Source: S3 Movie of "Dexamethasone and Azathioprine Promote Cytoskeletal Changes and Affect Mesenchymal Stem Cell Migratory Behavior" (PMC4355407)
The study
The authors culture human mesenchymal stem cells, isolated from term chorionic membrane (placenta), with one of two drugs used against inflammatory bowel disease, azathioprine or dexamethasone, and examine viability, nuclei, cell shape, actin, adhesions and migration.

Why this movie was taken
It is one of three short, fast time-lapse movies made to look at protrusion activity; the other two show control/vehicle and azathioprine cells. Left panel ("DEX 24H"): cells treated with 10 µM dexamethasone for 24 h. Right panel ("DEX 7D"): different cells, treated for 7 days. There is no untreated control in this file. After treatment the cells were detached, replated on fibronectin-coated (2 µg/ml) glass-bottomed dishes for 1 h in medium with 10% serum, then filmed. Phase microscopy, 10x objective, no fluorescent marker. One frame every 10 s for 50 min; the printed clock (h:min:s) runs from 00:00:00 to 00:50:00. No scale bar is visible in the frames supplied.

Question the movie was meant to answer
How do the cell edge and protrusions behave over 50 min in cells treated with dexamethasone for 24 h or for 7 days?

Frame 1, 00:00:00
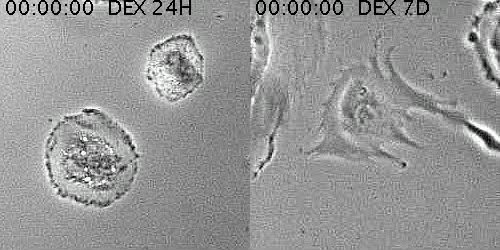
These are placental mesenchymal stem cells re-establishing their shape on fibronectin about an hour after detachment. Such cells normally grip fibronectin through integrins, push the membrane out with branched actin in flat lamellipodia, and pull back with myosin II. An edge that fails to adhere folds up as a ruffle. Dexamethasone acts through the glucocorticoid receptor, largely by changing transcription, and in other mesenchymal stem cells it enriches the RhoA activator GEF-H1 at focal adhesions (PMC4179489), so 24 h and 7 days of exposure could leave different adhesion and actin machinery. The movie tests how each edge then behaves, though without a control here.

The two 24 h cells have a radial shape with no front or rear: each is a disc with organelles gathered around the centre. In the larger one a thin lamella surrounds them, ending in a beaded, phase-dark rim, probably thickened, ruffling membrane.

The 7-day cell at the centre is spread very thin, with nucleoli visible and several tapered extensions separated by concave edges, which suggests tension between a few anchored points. Its lamella runs without a visible boundary into a long arm that ends in a thick, haloed segment. No second nucleus lies along the arm, so it is probably the cell's own, although its far end leaves the field. At least one other 7-day cell has a dark, thick margin, so the population is mixed. A single frame cannot say which edges are advancing.

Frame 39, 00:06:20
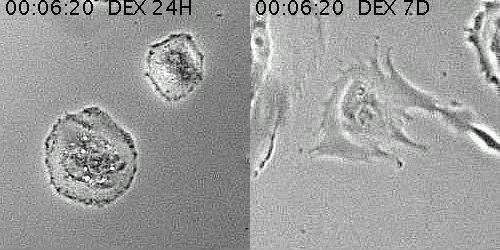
The 24 h cells are rebuilding their margins in place with very little spreading. The beads along the larger cell's rim rearrange and a folded bulge at its top shifts slightly outward, but its footprint grows by 1% at most. The smaller cell gains about 2%, thickening its upper rim and putting out a small point on its left margin. Probably actin assembly at the edge is nearly matched by rearward flow and failed adhesion, so new membrane folds up as ruffles.

The central 7-day cell remodels its extensions separately. One pointed extension lengthens slightly during the first three minutes and then stalls, while the knob-tipped one beside it shortens slowly throughout, which points to local control of protrusion and retraction. Its long arm flattens and widens next to the thick, dark segment, probably as a small lamella spreads along the shaft. The tail of the cell on the other side becomes smoother and straighter, consistent with rising tension. None of these cells clearly translocates yet.

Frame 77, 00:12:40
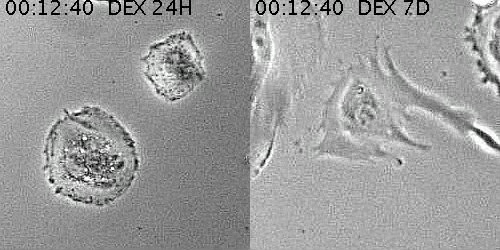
The 24 h cells keep reworking their margins with little gain in area. In the larger one, the fold at the top sharpens into a ridge that ends in a small spike at the rim, two dark knobs sit at the lower left from about 8 min, and a second dark line appears inside the left margin, probably a ruffle folding back over the lamella. The smaller cell's thick upper edge breaks into beads and its corners sharpen, suggesting local pulling between anchored sites.

In the central 7-day cell, the long arm loses its pinch between about 10 and 12 min and becomes a smoother, evenly dark band. Cytoplasm has probably moved into the narrow stretch, or the membrane there has widened; phase contrast cannot separate these. The cell draws in its lower left corner slightly, while its pointed and knob-tipped extensions nearly hold their length, so the knob's earlier shortening has slowed. The thick-margined cell grows small rounded knobs, possibly blebs or ruffles. No cell body clearly moves.

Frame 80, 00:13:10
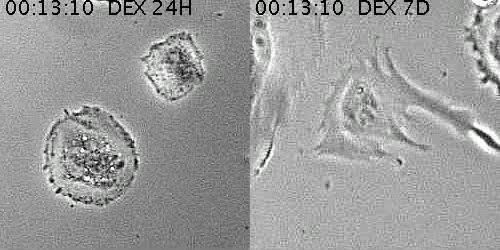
Adhesion holds the 7-day cells almost unchanged over these 30 seconds. The central cell keeps its lower left corner, concave lower edge and both extensions in place, so traction and anchorage are probably near balance there. A dark speck beside that corner is not a shed cell fragment: it was already separate from the cell, passes close to the tip and drifts away in steady steps, so the tip's brief apparent lengthening at 00:12:50 is not protrusion. The cell's long arm also keeps its smooth shape.

The larger 24 h cell keeps its ridge, spike and outline, so this fold lasts longer than the half-minute shown here. The smaller cell's margin looks a little more beaded, without clear advance or retraction.

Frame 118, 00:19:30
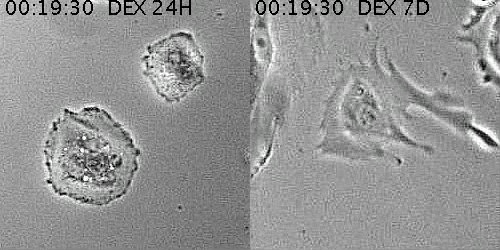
The central 7-day cell now puts most of its new protrusion into its long arm and its pointed extension. The arm widens on its upper side beside the thick, dark segment by about 00:16, and from about 00:15 a thin lobe emerges farther along the shaft and lengthens into a blunt side branch by 00:19:30. This is probably actin-driven lamellipodial growth from an already anchored shaft, though redistribution of cytoplasm could contribute to the widening. At about 00:18 the thick, dark segment draws into view as a free end, with no cell body beyond it, which strengthens the reading that this whole arm belongs to the central cell. The pointed extension begins to lengthen after about 00:14, while the knob-tipped one holds. The thick-margined cell extends a pointed projection after about 00:17 and its knobs rearrange, so at least part of that margin can advance.

The 24 h cells mainly rework their rims, and the smaller has slowly gained about 5% in area since the start. In the larger one, the second line inside the left margin fades into a single scalloped rim, probably as a ruffle flattens or merges, while the top rim gathers a thick, dark bar. The smaller cell draws in its left corner slightly. No cell body clearly translocates.

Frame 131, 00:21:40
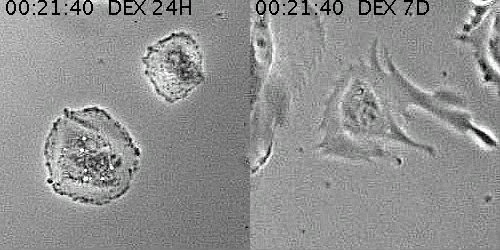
The central 7-day cell consolidates the new side growth on its long arm while still extending it slowly. The blunt branch becomes a more compact, evenly dark lobe and its edge advances at roughly a third of its first pace, so it is filling or thickening as it slows. The narrow join between the shaft and the thick, dark segment becomes less distinct as the two merge into one taper, while that segment's free end draws in. The pointed extension also creeps outward, and the lower left corner withdraws a little. The thick-margined cell keeps its pointed projection, whose tip darkens, perhaps from membrane piling up there.

The larger 24 h cell gathers a dark knob at its lower left corner from about 00:20:10 and another on its right margin, and its left rim becomes a more continuous line, probably as ruffled membrane folds together. The smaller cell's lower right corner sharpens slightly. Neither cell clearly spreads or moves.

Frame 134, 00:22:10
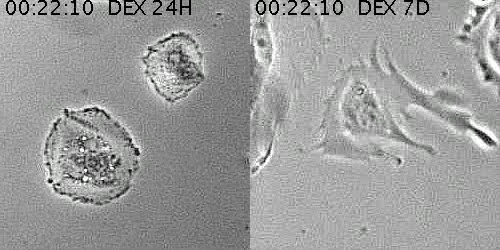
Over these 30 seconds, adhesion and contractility hold both sets of cells nearly steady. In the central 7-day cell, the blunt side branch on the long arm keeps its reach, as expected now that its outgrowth is slow. The cell keeps its pointed and knob-tipped extensions and the concave edges between them, as expected if its anchored sites still balance its internal pull. A faint line beyond its lower left corner at 00:22:10 could be a very thin protrusion reaching toward a small speck that was already there, but one frame is not enough to call it growth. The slight paling of its lower lamella is within frame-to-frame contrast variation, so it does not show thinning.

The larger 24 h cell retains its ridge, spike and lower left knob. These folds therefore outlast the half-minute, although parts of the rim have changed more quickly before. Neither 24 h cell clearly spreads, retracts or moves.

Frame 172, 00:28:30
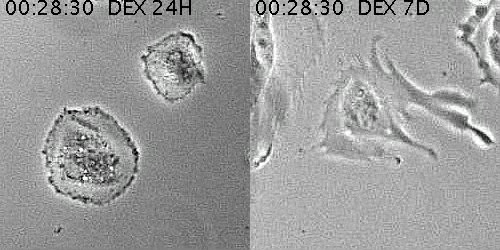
The central 7-day cell keeps extending the side branch of its long arm. The branch lengthens gradually alongside the shaft and its base broadens, so its growth is slow but sustained. Actin-driven protrusion is the likely source, with some cytoplasmic inflow possible. The main shaft behaves differently: its join with the thick, dark segment sharpens into a step by about 00:25, reversing the smooth taper, and that segment draws back. One arm can therefore extend a branch while its older end pulls in. Elsewhere on this cell, the pointed extension lengthens further, the lower left corner withdraws, and one of two narrow extensions near the arm's root broadens at its tip into a small fan by about 00:27, probably a new lamellipodium. In the thick-margined cell, the dark projection lengthens and thins, splaying into small points by about 00:25, probably exploratory contacts. The far-side cell's tail shortens slowly.

The larger 24 h cell loses its spike and lower left knob as its ridge shortens and separates from the rim, so those folds were temporary, but its right margin keeps thickening. The smaller cell's right side becomes indented between sharper corners, consistent with local contraction between anchors. Neither clearly travels.

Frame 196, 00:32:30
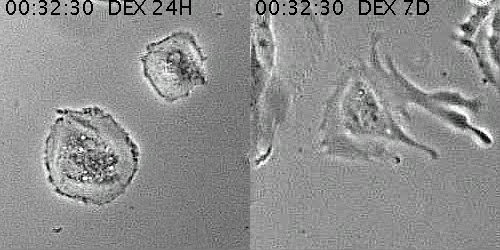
The central 7-day cell keeps growing its side branch while the older end of the same arm pulls in. The branch gains a little length, and by about 00:31 its blunt tip splays into small points, perhaps because actin-driven protrusion is now concentrated at a few sites. The thick, dark segment shortens slightly, consistent with continued contraction or slow release of its distal attachment. The cell's pointed and knob-tipped extensions hold, while its lower left corner continues its slow withdrawal. The speck beyond that corner stays separate, further weakening the idea of a protrusion reaching it. The fan on the narrow extension near the arm's root persists, so it is not a brief ruffle. The thick-margined cell pushes a small dark point outward from its knobbed side, while its lower projection keeps roughly the same reach.

The larger 24 h cell extends a short projection at its upper left corner from about 00:31, beside the ridge, while its left rim smooths and draws in slightly. In the smaller cell, beading gives way to a more continuous rim and a dark knob builds at the lower right corner, probably as folded membrane redistributes. The smaller cell is now about a tenth larger than at the start, so it is spreading slowly. Neither travels.

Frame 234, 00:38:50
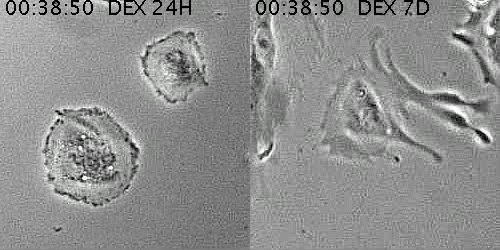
The central 7-day cell shifts its growth further into the side branch of its long arm, which lengthens steadily. By 00:38:50 the branch's middle has narrowed and its tip has spread into a small fan, probably a lamellipodium gripping new fibronectin while tension thins the stalk behind it. The older thick, dark segment draws in only slightly, so its attachment still largely holds, though a thin neck now separates it from the shaft. The pointed extension lengthens again after a brief halt, while the knob-tipped one nearly keeps its length and the lower left corner goes on withdrawing, so each part of this edge is controlled separately. The thick-margined cell turns its knobbed outgrowth into a longer, dark spike from about 00:34, while its lower projection smooths. The far-side cell's tail keeps shortening, and a faint, thin strip is already visible beyond its tip.

The 24 h cells reshape their rims. The larger one folds its upper left projection into the corner and develops a notch at its lower left. The smaller one draws its lower right knob into a thin spike, which shortens again by 00:38:50, consistent with brief protrusion or membrane pulled under tension, and its footprint grows by about 4% in these six minutes. Neither travels.

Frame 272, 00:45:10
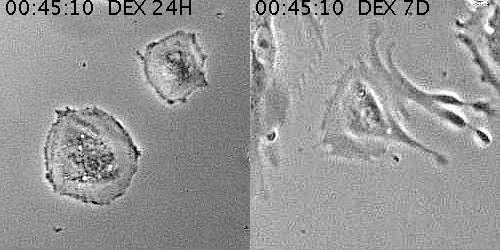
The 7-day cells now show their clearest rear-type retraction. The tail of the cell on the far side shortens toward its body, fastest just after 00:38:50, and rounds into a compact knob. It shortens continuously rather than recoiling in one snap, so tension has probably overcome its adhesions a few at a time. As the tail withdraws, a thin lobe darkens beside it. The fainter strip farther out was there before this retraction, so it is not simply membrane peeled off by it; both are more likely thin lamella, though phase contrast cannot prove this.

The central cell's long arm thins between swellings on both branches. The side branch still reaches slightly farther, while the older segment's end rounds into a bead on a narrow neck, consistent with tension along anchored stalks. The pointed extension lengthens clearly, the fan on the narrow extension near the arm's root spreads toward the field edge, and the knob stays put. The thick-margined cell shortens and thins its dark spike.

The 24 h cells become more angular. The smaller one pushes a thin spike from its left corner after about 00:43 and is still slowly gaining area, and the larger sharpens points at its upper left and right margins, probably at local anchors. Neither travels.

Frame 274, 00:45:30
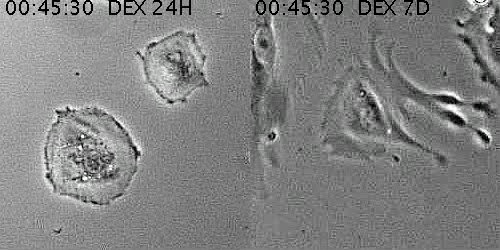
Over these 20 seconds, neither group visibly remodels, so protrusion, contraction and adhesion stay close to balance on this timescale. The central 7-day cell's long arm keeps its swellings, narrow necks and end bead. The bead neither snaps back nor rounds up further, so its attachment probably still bears the tension along the stalk. On the far side, the compact knob and the thin lobe beside it also persist, and any further shortening is too small to see in this time. The central cell holds its corners and both extensions. The 7-day field darkens as a whole at 00:45:30, so the fainter left edge of its lamella and the darker look of its cell body do not show thinning or contraction.

The smaller 24 h cell keeps the spike at its left corner, and the larger one keeps its sharpened points. These points therefore last at least tens of seconds, which fits local anchorage but does not prove it.

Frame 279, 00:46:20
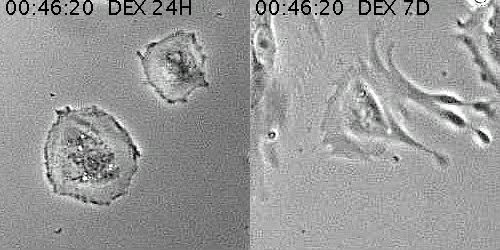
Adhesion and contractility keep most edges in both groups nearly steady for these 50 seconds. In the central 7-day cell, the long arm keeps its swellings and its terminal bead in place. The neck before the bead looks fainter at 00:46:20, but the whole 7-day field brightens in that frame and the bead does not recoil, so there is no sign that the neck has broken. The cell holds its concave edges and both extensions, and the apparent paling of its lamella has the same imaging cause. On the far side, retraction has not quite ended: the compact knob becomes a little smaller and rounder.

The smaller 24 h cell keeps its left spike and angular corners, now for close to a minute, which modestly strengthens the case for local anchorage. The larger cell keeps its sharpened points and beaded rim; the dark speck nearing its upper left corner drifts in from outside and is not a shed fragment.

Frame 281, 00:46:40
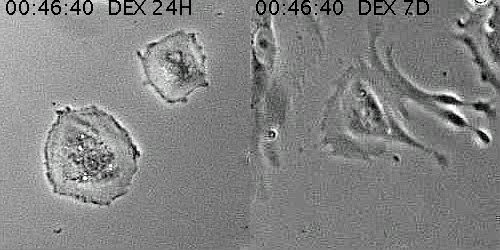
The central 7-day cell holds its shape over these 20 seconds, so its adhesions still bear the tension in the stalks. Its long arm supports this: the neck leading to its terminal bead is traceable again at 00:46:40, and the bead has not moved, so the neck's earlier faintness was not a break. The cell keeps its corners, concave edges and both extensions. The whole 7-day field darkens in the last frame, so the darker look of its cell body and lower lamella does not show contraction or thickening.

The 24 h cells also keep their outlines, including the smaller cell's left spike and the larger cell's sharpened points, which fits continued local anchorage. The drifting speck is now just outside the larger cell's upper left corner. Any extra dark detail there is therefore not evidence of a new protrusion.

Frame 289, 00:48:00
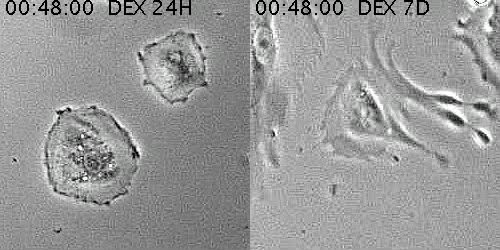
The far-side 7-day cell finishes drawing in its tail while the central cell stays anchored. The compact knob loses most of its halo and shrinks markedly over these 80 seconds, probably as its contents flatten or move into the body, while the thin lobe beside it becomes darker and better defined. The central cell's long arm keeps its swellings, necks and terminal bead without recoil, so the narrow stalks probably still bear tension between their attachments, and both extensions hold. A dark particle first appears away from its lower left corner at about 00:47:30, passes just below it and continues beyond the cell by 00:48:00, so it is drifting material, not a protrusion or shed fragment. That last frame is brighter across the 7-day field, so the paler lamella does not show thinning.

The smaller 24 h cell reshapes its margin: a new point appears at its lower left corner after about 00:47 and the left spike becomes shorter and thicker, consistent with local contraction between anchors. The larger cell retains its angular outline and upper left point after the drifting speck moves away, so that point belongs to the cell. Neither clearly travels.

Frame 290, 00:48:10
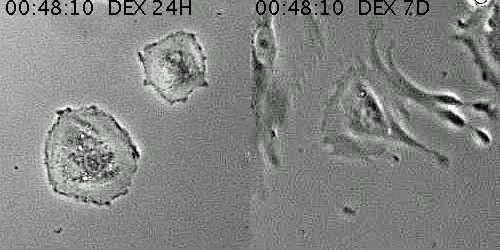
Neither group remodels visibly in these 10 seconds. Lamellipodia of spreading fibroblast-like cells generally advance by at most a few micrometres per minute, so one frame interval would move an edge by little more than this image can resolve. Stillness here therefore does not mean that actin turnover has stopped. The central 7-day cell's long arm keeps both narrow necks and its terminal bead without recoil, and the cell holds both extensions, as expected if their adhesions still bear the tension. The whole 7-day field darkens again, so the darker nuclear region and lower lamella of the central cell do not show contraction or thickening.

The dark particle below the central cell moves farther away and turns as it goes, which supports reading it as free-floating material. The 24 h cells keep their angular corners and beaded rims, including the smaller cell's recently sharpened lower left corner.

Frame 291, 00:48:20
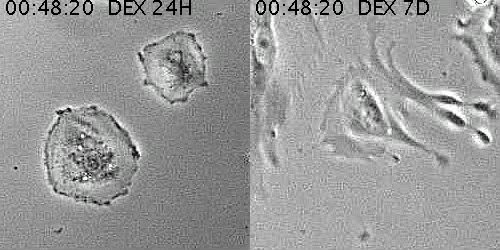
Neither group visibly remodels in these 10 seconds, and the 7-day cells' attachments hold. The interval is too short to judge protrusion but more informative about detachment: in other mesenchymal cells, a tail that loses its adhesions often retracts abruptly (PMC10881163). The central cell's long arm shows no such recoil, keeping its swellings, narrow necks and terminal bead in place, so no abrupt release has occurred there. The cell likewise keeps its concave edges and both extensions, and the small remnant of the far-side tail does not shorten. The whole 7-day field brightens again, so the paler cell body and lower lamella of the central cell do not show thinning.

The 24 h cells keep their angular corners and beaded rims, including the smaller cell's lower left corner. This fits continued local anchorage, with no clear spreading or travel.

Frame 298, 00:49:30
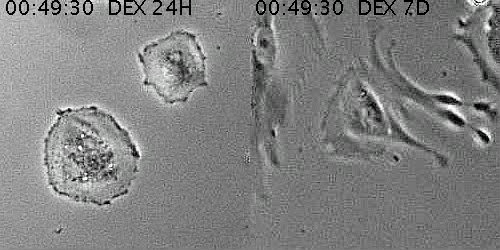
Adhesion still balances pulling in both groups, and no edge clearly advances or withdraws over these 70 seconds. In the central 7-day cell, the long arm keeps both narrow necks, its swellings and its terminal bead without recoil, so its attachments are probably still under tension but holding. The cell keeps its concave edges and both extensions, and the small remnant of the far-side tail does not shorten further, while the thin lobe beside it stays distinct. The whole 7-day field darkens in the last frame, so its darker cell bodies do not indicate contraction.

The 24 h cells keep their angular corners and beaded rims. The smaller cell's left spike is now a short, thick point at a corner that has lasted several minutes, longer than some earlier folds, which fits local anchorage.

Earlier growth in the 7-day cells showed mostly over several minutes, so these short comparisons rule out abrupt release better than slow creep.

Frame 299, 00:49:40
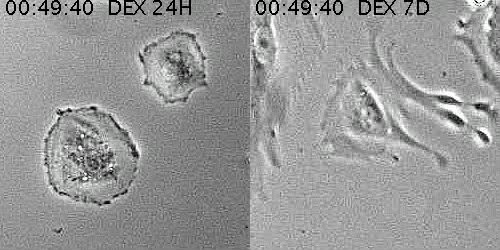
Neither group visibly remodels in these 10 seconds, so adhesion still holds both sets of edges, although the interval is too short to exclude slow creep. In the central 7-day cell, the long arm keeps both necks, its swellings and its terminal bead without recoil, so there is no sign of sudden release. The cell keeps its concave edges and the tip of its pointed extension. Its dark knob also stays in place, whereas the loose particles nearby drifted past within tens of seconds. This supports the knob being anchored to the cell or substrate, although the membrane joining it to the lamella is barely resolved. The whole 7-day field brightens again, so the paler cell body and lamella do not show thinning.

The 24 h cells keep their beaded rims and angular corners, including the smaller cell's thickened left point, consistent with continued local anchorage.

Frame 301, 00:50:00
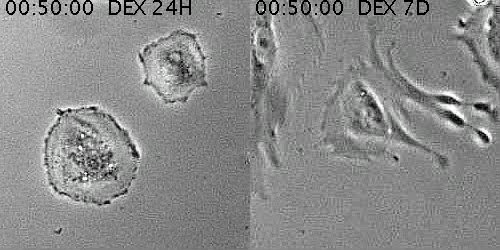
Neither group visibly remodels in the last 20 seconds, so the movie ends with adhesion still holding both sets of edges. The central 7-day cell's long arm keeps its necks and terminal bead without recoil, and the cell keeps both extensions. Its darker cell body at 00:50:00 comes with darkening of the whole 7-day field, not contraction. The 24 h cells keep their beaded rims and angular corners.

Over the full 50 minutes, the two 24 h cells folded and reshaped their margins but differed in spreading: the smaller gained about a fifth in area, while the larger gained only about 5%, probably because its new protrusion was largely offset by rearward flow and ruffling. The central 7-day cell instead lengthened, branched and retracted individual arms over minutes, which suggests separate local control of actin growth, tension and adhesion. The far-side 7-day cell withdrew its tail while its nucleus crept a short way inward from the field edge, so it may have begun to move; no other cell body clearly travelled. With so few cells, mixed shapes at 7 days and no control in this file, that difference cannot be assigned to dexamethasone or its duration.

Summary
These placental mesenchymal stem cells shape themselves through edge protrusion, grip on fibronectin and internal contraction. The two 24 h cells repeatedly folded their beaded rims. In the larger, which gained only about 5% in area, a lower left knob enlarged at about 00:20 and was gone by 00:28:30, while its right margin thickened from about 00:19 and stayed thick. The smaller spread slowly throughout, gaining about a fifth in area as its interior paled, and was clearly angular by 00:45:10, suggesting pulling between local anchors.

The 7-day cells remodelled individual arms. The central cell's long arm, which has no cell body at its far end, sprouted a side branch from about 00:15 that lengthened until about 00:45, while its older end drew in, mostly between 00:18 and 00:30, and beaded. The cell's pointed extension lengthened from about 00:14, by roughly two-thirds overall. A narrow extension near the arm's root opened into a fan from about 00:27. Its lower left corner withdrew steadily and its knob-tipped extension shortened slowly. On the far side, another cell's tail shortened, fastest after 00:38:50, and had shrunk to a remnant by 00:48:00 while its nucleus crept inward from the field edge. No other cell body clearly travelled.

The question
The movie answers partly. It shows how these edges behaved: the 24 h cells ruffled and reshaped around their circumference, with slow spreading in the smaller one (compare 00:00:00, 00:21:40 and 00:50:00), whereas the 7-day cells extended, branched and retracted separate arms over minutes (00:15 to 00:45:10). The 24 h cells made only short spikes, such as the smaller cell's left one after about 00:43.

It cannot say whether dexamethasone or its duration caused this. It has no control, two 24 h cells and a few 7-day cells of mixed shape. The discs and branched cells may differ mainly in how far they have spread: in the same study's 20 h films, the fields for both durations open with many disc-like cells, and an hour later many have pointed extensions. In the companion short films, control and vehicle cells also rework beaded, angular margins with little travel, and an azathioprine cell also has long arms with thick, dark stretches. Phase contrast also cannot separate actin growth from contraction or adhesion.

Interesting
1. The two branches of the central cell's long arm thin into necks between swellings by 00:45:10. This could be pearling, in which membrane tension beads a weakly supported tube, or uneven cytoplasmic flow; modelling of thinner membrane nanotubes suggests that local differences in membrane composition can also make beads (PMC7018976). The shape is clear; the cause is uncertain. Actin and microtubule imaging, plus myosin inhibition or tether-force measurement, would test it.

2. The central 7-day cell withdraws one corner steadily while its pointed extension, side branch and fan grow elsewhere on its edge, and its body becomes more triangular. This may be early polarisation before migration, although the growing sites do not share one direction. I am fairly sure of the shape change, not its meaning. Longer tracking with paxillin and Rac or RhoA reporters would show whether it predicts direction.

3. The far-side cell's tail withdraws smoothly rather than snapping back, and its knob shrinks between 00:45:10 and 00:48:00 as a thin lobe beside it grows darker. A fainter strip farther out predates the fast retraction, so it is not simply membrane left by it. The shrinkage is not a brightness effect; whether the lobe is new protrusion or flattened tail is uncertain. A membrane label with interference reflection imaging would separate new contact from membrane left behind.

